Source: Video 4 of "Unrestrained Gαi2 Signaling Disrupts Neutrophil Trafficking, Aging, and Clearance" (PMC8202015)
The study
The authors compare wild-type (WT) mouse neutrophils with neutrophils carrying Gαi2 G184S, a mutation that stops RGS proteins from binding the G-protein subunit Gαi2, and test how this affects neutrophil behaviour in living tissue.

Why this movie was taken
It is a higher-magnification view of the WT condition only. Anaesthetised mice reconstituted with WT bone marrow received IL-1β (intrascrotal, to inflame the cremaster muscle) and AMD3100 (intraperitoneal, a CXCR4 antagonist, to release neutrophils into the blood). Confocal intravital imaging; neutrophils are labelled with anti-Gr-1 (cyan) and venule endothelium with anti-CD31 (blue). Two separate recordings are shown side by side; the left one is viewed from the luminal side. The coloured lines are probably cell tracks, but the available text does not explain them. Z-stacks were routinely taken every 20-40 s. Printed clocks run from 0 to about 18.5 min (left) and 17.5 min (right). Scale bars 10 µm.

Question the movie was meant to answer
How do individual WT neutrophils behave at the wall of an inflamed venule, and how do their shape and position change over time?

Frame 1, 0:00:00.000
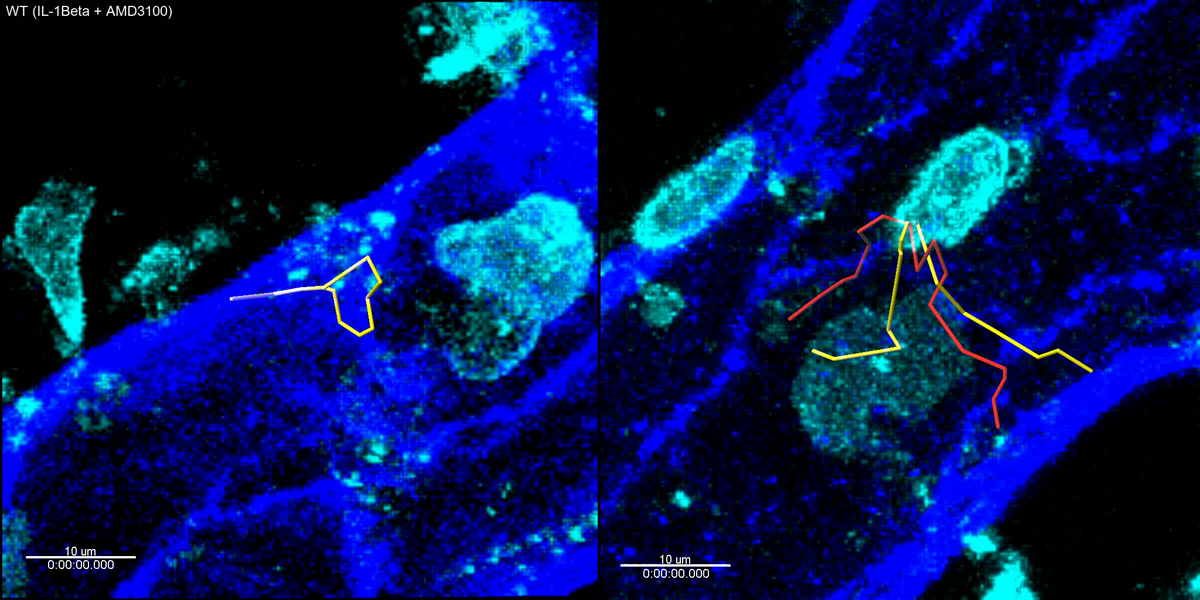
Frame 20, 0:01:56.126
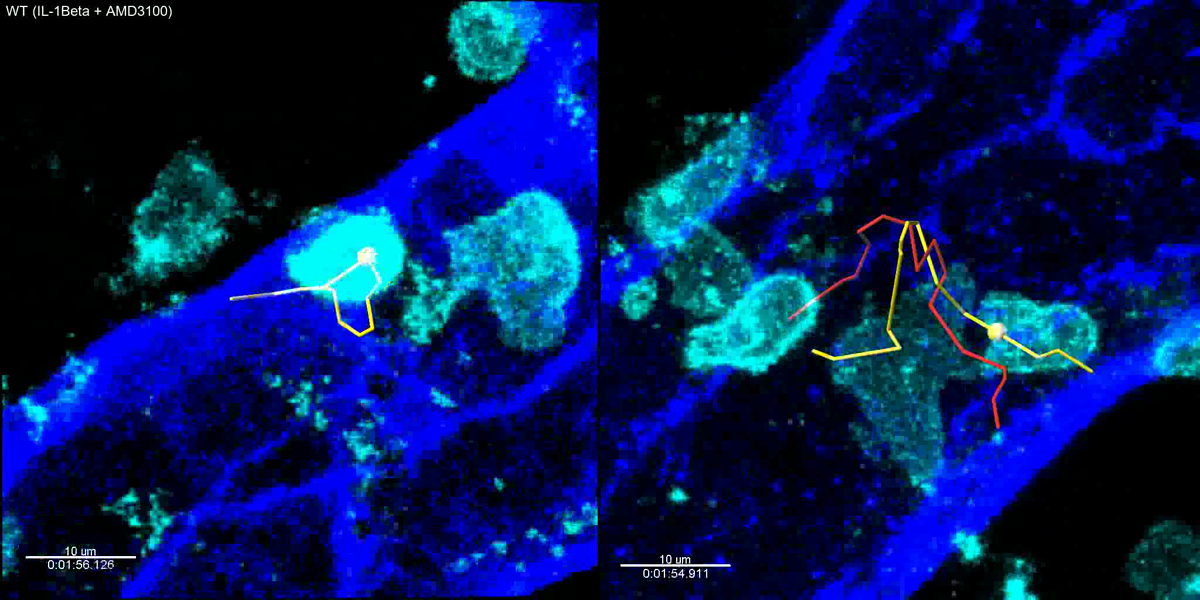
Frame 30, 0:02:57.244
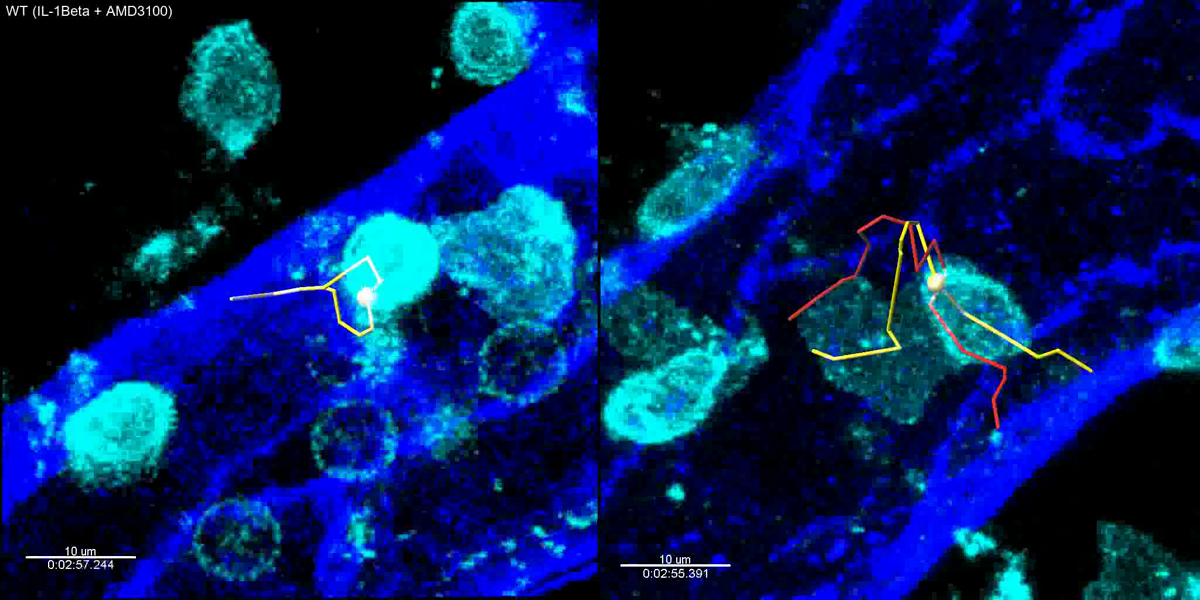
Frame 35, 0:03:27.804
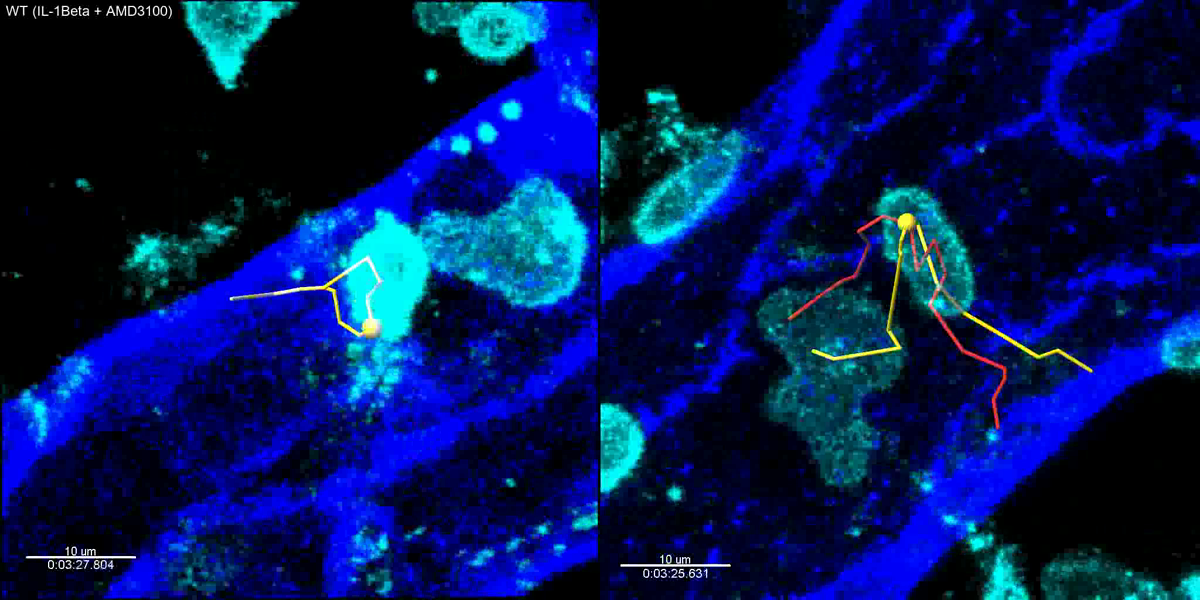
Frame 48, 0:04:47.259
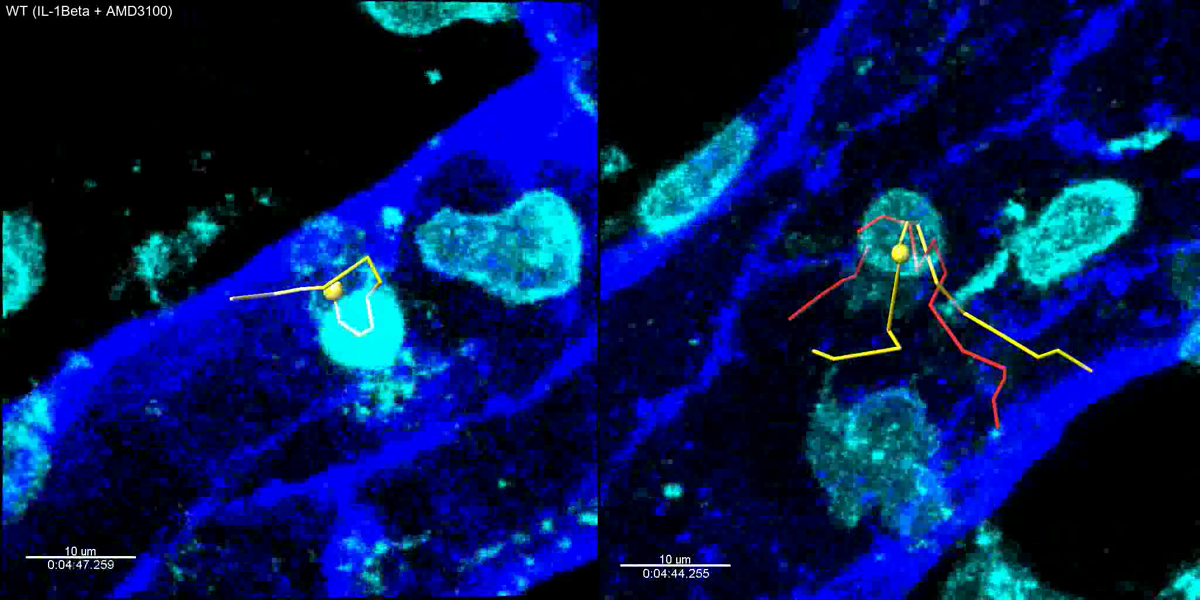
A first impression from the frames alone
The left exit site is marked by a Gr-1-positive extravascular patch long before the exit, and may serve three neutrophils. Seen: a speckled Gr-1 patch lies just outside the wall from the first frame and stays there while cells come and go. By 1:56 a dim neutrophil appears behind it and moves into tissue. From 13:51 the tracked neutrophil emerges at nearly the same place, and from about 18:08 another cell tapers into that spot. The notes treat the patch as debris and count only two users. Established: several neutrophils can leave by one site, and migrating leukocytes can leave membrane behind. Inference: the patch may be residue from earlier exits, material on a perivascular cell, or a mark of a weak point in the wall. It may or may not attract followers.

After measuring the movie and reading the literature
Stained patch outside vessel: exit marker not shown
A stained patch sits just outside a small vein for about 13 minutes before one white blood cell squeezes out beside it, but one exit that close to a patch could easily be chance, the supposed earlier user did not cross the wall at that spot in the images, and the paper's own reused exit shows no lasting patch.

The decisive test could not be run: whether exits fall nearer to earlier patches than chance needs many exits and z-stacks, and there is one completed exit here. The claim that the patch marks the site is therefore not supported.

What is seen is solid. A speckled Gr-1 patch, cell-sized and nearly stationary, lies outside the left wall from the first frame, separated from it by a dark gap of 1-2 um. The tracked neutrophil then crosses beside it: Gr-1 at the wall line climbs from about 10 to nearly 250, the cell pushes the patch aside, and a thin tail holds on before release.

Of the three proposed users, one completed exit is confirmed. The dim neutrophil at 1:56 appears whole over the patch within one interval while wall and lumen signal stay flat. Its tail later points toward the wall, but no crossing registers, so it probably came from another depth or exit. The later cell is a probable follower: it points at the hole from frame 142 and the wall line stays occupied, but a tissue neutrophil merges with the patch and the movie ends.

The exit was 2.0 um from the early patch. In that recording 11% of the wall is within 2 um of a patch and 39% within 3.5 um, though these fractions move with threshold (2-24% and 26-54%). One event cannot show preference. The paper's own hot spot, on the right, has 0-2.3% bright pixels within 5 um while unoccupied, against 19-24% around the left exit. It is seen face-on and part of it lies under the drawn tracks, so a patch at another depth is not excluded. The Video 5 exit is ambiguous: clean farther out, but with faint signal near the wall beforehand.

Long-lived perivascular Gr-1 is commoner in the WT than the G184S field of Video 3 (6-9% against 0.02-0.6% of the shell), as residue would predict. That is one field each. Supplementary Figure 5A shows no obvious coat in WT, and Video 5 shows clumps in G184S.

The source paper's legend reports the left crossing and the right hot spot; Figure 5 and Supplementary Figures 5-6 do not plot or discuss the patch. The nearest opened paper, PMC6456621, already describes hotspots used by three or more neutrophils. What remains is one unidentified patch beside one exit. Its nature, depth and any effect on cells are untested.

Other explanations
(a) Composition: residue from earlier exits, about 30%. For: Video 3 static perivascular Gr-1 is 6-9% of the 2-8 um shell in WT and 0.02-0.6% in G184S, with comparable intravascular Gr-1. Against: one field each, display not matched; Supplementary Figure 5A WT shows, by eye, no obvious continuous perivascular coat; Video 5 G184S has perivascular clumps; lasting deposition was not seen. (b) Composition: perivascular phagocyte or pericyte carrying antibody, about 40%. For: cell-sized, elongated along the wall, beaded, stationary. Against: no marker, and a literature search found no direct support. (c) Composition: immobile or partly out-of-plane neutrophil, about 20%. (d) The patch, or the cell under it, attracts neutrophils or marks a weak point, about 10%. For: 1 exit and 1 queued follower. Against: base rate, dark gap, hot spot without a patch. (e) Projection overlap only: not excluded without z; against it, the patch moves aside as the cell emerges.

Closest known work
Nearest, opened: PMC6456621, hotspots where at least three neutrophils use one entry or exit site, one or two per 100 um, citing earlier work on elongation and microparticle deposition at the trailing edge. Same: site reuse and a held tail. Left as new: only an unidentified Gr-1 patch seen before 1 exit, without evidence that it predicts it. PMC9672103 (opened): cremaster transpericyte hotspots, about 70% within 10 um of perivascular mast cells, commonly more than 3 consecutive cells; the landmark is identified and counted there, unlike here. PMC10431918 (opened): delayed uropod detachment and elongation after IL-1b; matches the tethered tail. PMC3448630 (opened): basement-membrane low-expression regions and pericyte gaps as gates. Abstract only: PMC7806483 (neutrophil-derived trails), PMC6303217 (CXCL1/CXCL2).

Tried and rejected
Frame-20 cell as an exit through this site: not supported by the across-wall profile. Patch growth as a signal: confounded. First Video 3 pass used a wrong scale (27 px bar); redone with 130 px = 80 um. A check's hot-spot reading was inflated by the drawn tracks; redone with tracks masked (the mask removes 1430 of 3405 disc pixels). Video 5 exit as a clean counterexample: withdrawn. One tissue-side disc read 0-3 in frames 1-145, but two nearer the wall read about 19-36 and 31-66 from frame 31 to 139, fell to 1-6 at 157-163, and a faint strip is visible at frames 60 and 120. One script failed.

